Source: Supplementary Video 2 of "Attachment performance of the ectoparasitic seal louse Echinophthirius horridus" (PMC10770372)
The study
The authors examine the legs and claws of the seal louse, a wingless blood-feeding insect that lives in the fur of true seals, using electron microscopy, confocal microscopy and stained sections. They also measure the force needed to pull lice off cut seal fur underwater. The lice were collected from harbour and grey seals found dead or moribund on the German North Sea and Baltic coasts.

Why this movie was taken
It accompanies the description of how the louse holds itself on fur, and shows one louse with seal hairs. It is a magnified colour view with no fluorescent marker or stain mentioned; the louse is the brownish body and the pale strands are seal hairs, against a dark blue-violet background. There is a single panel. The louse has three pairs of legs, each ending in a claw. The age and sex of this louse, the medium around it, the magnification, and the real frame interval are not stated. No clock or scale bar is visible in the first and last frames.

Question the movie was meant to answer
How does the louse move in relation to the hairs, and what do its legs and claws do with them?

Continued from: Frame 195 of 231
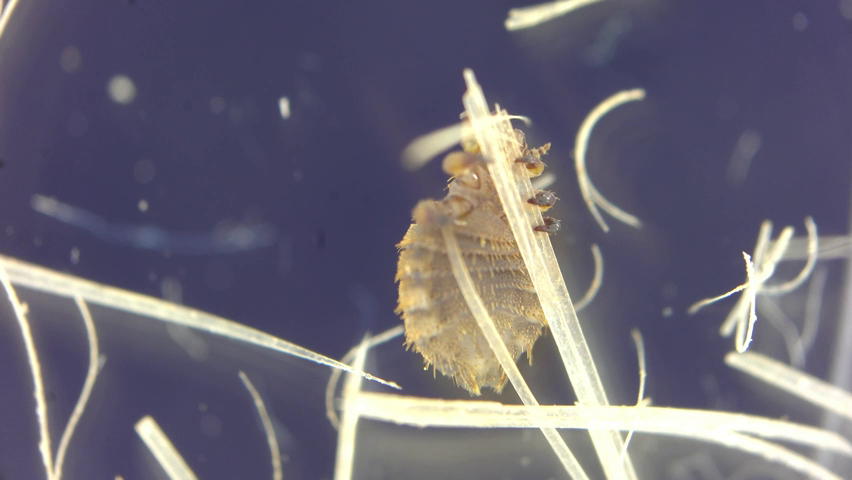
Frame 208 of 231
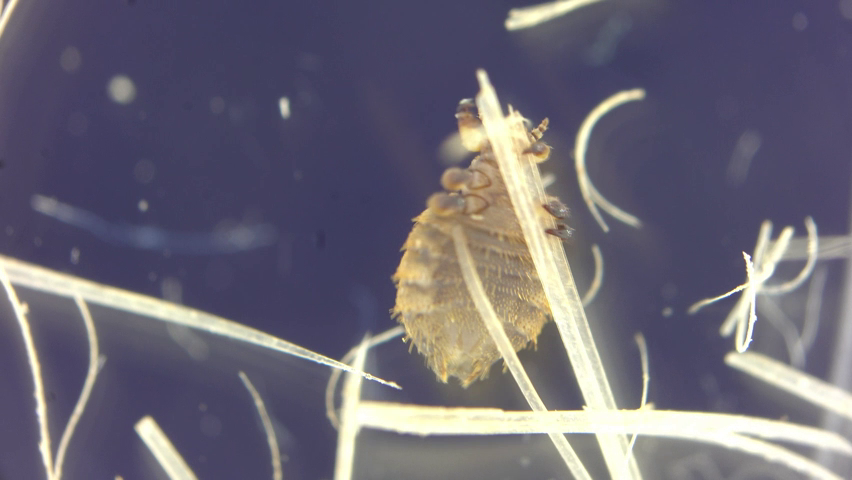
The louse keeps its front and rear claws on the outer hair while its middle leg again lets go and regrips, still without a lasting advance. Early on the middle leg stands free with its claw folded; after mid-interval it lays the claw back across the hair, slightly nearer the rear one. While it is free, the two hairs part again: the outer one moves outward together with the front and rear claws, and the inner one then swings inward across the body and returns. Because claws and outer hair shift by the same amount, those two legs are probably clamped on it and the inner hair merely lies alongside. At the end the claws shift a little tailward with the hair's end, probably a weak pull, though the thorax drops back too.

On the opposite side, the hind leg swings headward, off the diagonal hair's end, twice, and returns each time. The hair barely responds, further evidence against a sustained grip. Late on, the foreleg reaches out beside the head, exposing its dark claw, as the short hair there shrinks to a blur. The leg probably tipped that hair on end, but contact is hidden.

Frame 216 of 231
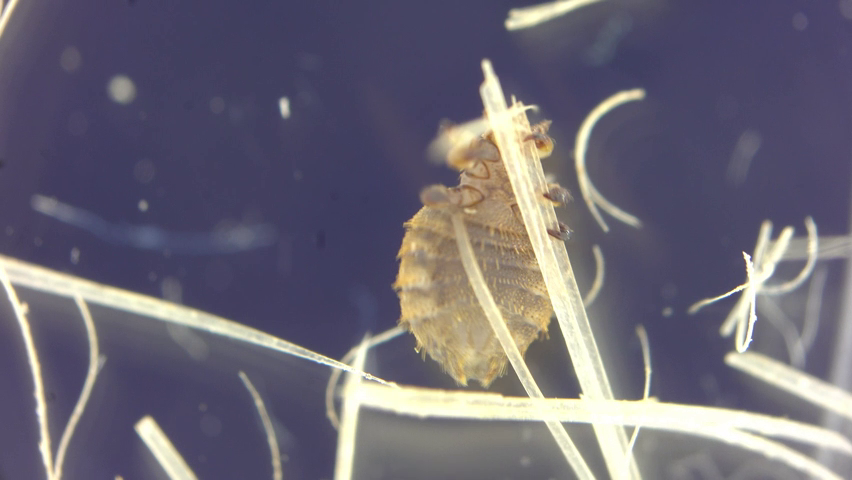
The louse heaves the outer hair aside with its claws, and the middle and rear claws move slightly apart along it. The paired hairs separate again, with the outer one swinging outward and back while the inner one moves little. The front, middle and rear claws all travel with the outer hair, good evidence that all three legs are attached to it. During the swing the gap between middle and rear claws widens and stays wider. The hair's end shifts headward by nearly as much as the middle claw, so this is only partly a middle-leg advance; the rest is probably the rear claw slipping on the hair. The rear claw itself ends about where it began.

The thorax regains a little headward ground while the abdomen tip mainly swings toward the shaft, so the body turns and perhaps stretches rather than walks. Both the blunt-ended and diagonal hairs shift slightly headward too.

On the opposite side, the foreleg folds in as the short hair comes to lie across the head, probably pulled or released by it. The hind leg sweeps inward over the diagonal hair's end, then back out, with no closed claw resolved.

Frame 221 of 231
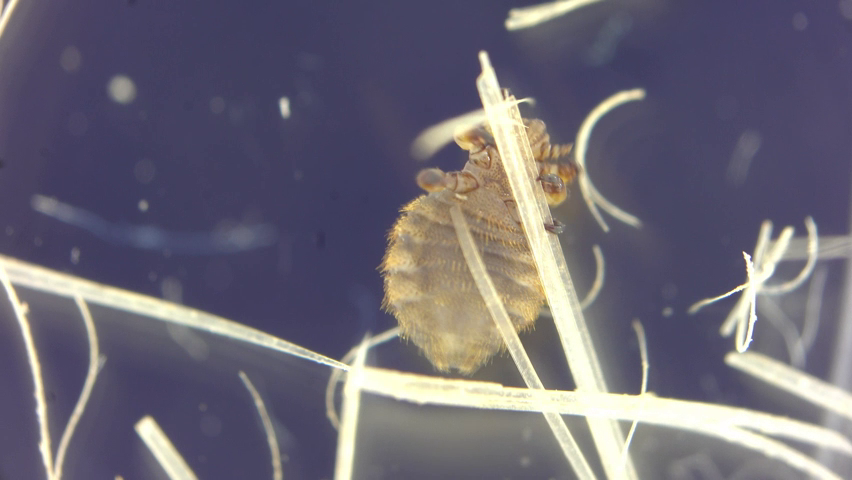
The louse frees its front leg and begins to pivot around its grip on the outer hair, with the rear leg as the main anchor. The front claw comes off the hair and the leg sweeps outward and tailward, its segments smearing. The head and thorax swing toward that hair, the thorax gaining about 5% of the body length headward, while the abdomen swings the opposite way. The rear claw stays tapered across the hair's edge throughout and shifts slightly headward with the hair's end. The louse has therefore probably turned and rolled by working against this hold. The hair crossing behind the abdomen shifts too, so some of the effort again moves loose hairs.

The middle leg blurs early, then settles nearby with its claw tip at the hair's edge, before it turns to expose its broad, amber tip. It may have touched or briefly held the hair, but no hair is seen between claw and leg at the end.

Farther headward, the striped head and a ringed antenna swing outward beyond the paired hairs. The opposite legs shift only slightly, while the diagonal hair's end stays almost still, giving no new sign of a grip there.

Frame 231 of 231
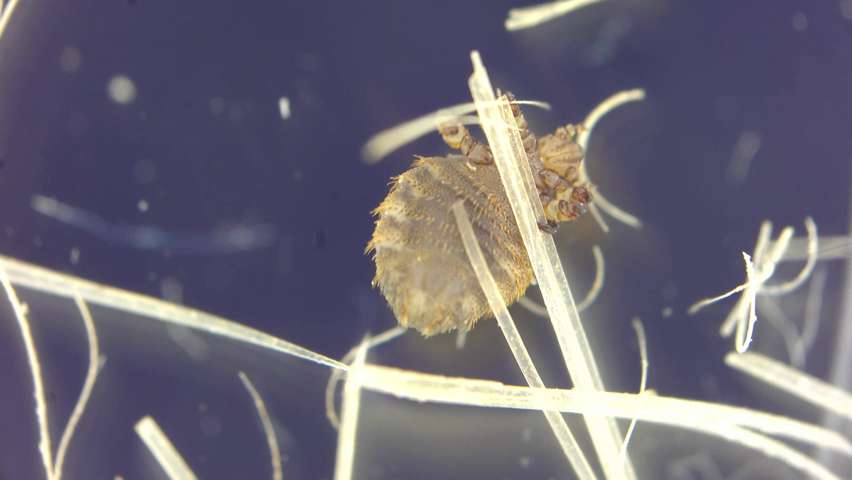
The louse completes its pivot around the outer hair, held by its rear leg and then probably also by the opposite foreleg. The rear claw stays across the hair's edge and moves only slightly sideways with it, while the head and thorax swing out past the pair of hairs. The abdomen swings the other way and its tip rises. The thorax moves headward by about a tenth of the body length, roughly what rotation about that claw would produce, so this is turning about an anchor and not stepping. The turn is quick, then the louse holds the new posture nearly still.

As the head passes, the opposite foreleg swings its dark claw over the blunt end of the outer hair and stretches along its far edge. The claw then stays at that end without moving, so it has probably caught the hair, although closure is hidden. A leg that had been cycling without a hold may thus have become a second anchor.

The front and middle legs of the first side now stand clear beside the head, with dark claws folded toward their amber tips and no hair visible between. The opposite hind leg is carried headward, away from the diagonal hair's end, which barely moves, so it was not holding that hair. The blurred hair beside the opposite legs swings outward, perhaps pushed or pulled by them.

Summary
The louse holds one hair with the claws of one side, steps along it leg by leg, and finally pivots around it. In seal lice each claw closes a hair against a thumb-like counterpart, and the grip needs continued muscle tension (PMC12749021). The real frame interval is unknown, so times are frame numbers. From about frames 20 to 120 the legs step in a regular order: one front step, then middle, rear, middle, rear, before the next front step. Between steps the claws draw the hair tailward. A barb on the shaft, and later the hair ends, move back by about two-thirds of a body length in frames 1–162, while the abdomen tip creeps headward by only about a tenth. In frames 125–162 the front and middle legs let go and regrip in turn. A twist and pivot about the front and rear claws follows (163–165). In 165–216 the shaft repeatedly parts into two hairs, and the claws follow the outer one. From 216 the front and middle legs come free, the body rotates around the rear claw, and the opposite foreleg reaches the held hair's blunt end.

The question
The movie answers much of it. The louse climbs relative to the hair, but because the hair is loose, the hair moves more than the insect. Stepping is clearest in frames 30–55 and 84–125, full release and regrip in 150–175, and the pivots in 163–165 and 216–231. Clamping is supported in two ways: rear claw and held hair slide tailward together (45–60, 99–106, 123–154), and they swing sideways together (195–216). Claw tips can be seen reaching across the outer hair, but pressure inside the claw is never resolved. The medium is not stated; seal lice are reported to become inactive on contact with water (PMC12749021), so this active louse may not have been submerged. The opposite legs mostly swing without a proven grip.

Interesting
First, the front leg steps once for every two middle and rear steps in the two complete series. It may choose the foothold while the other two do the hauling. Filmed seal lice also place the front legs first (PMC12749021). I am fairly sure of the order, less of the cause. Tracking all six legs on fixed hairs would test it.

Second, the same stroke that drags a loose hair should carry the louse forward on a hair rooted in skin. The matched sliding of claw and hair supports this. Filming the same animal on clamped and free hairs would test it.

Third, one side does nearly all the visible holding, and the body can turn about one or two claws. Seal lice are known to walk and rotate on a hair with the three legs of one side while the other legs move in the air (PMC12749021), so the idle-looking legs here are not necessarily failing. At the end the opposite foreleg probably becomes a second anchor, perhaps the start of a change of side. Its closure is hidden; a longer recording from another angle would settle that.

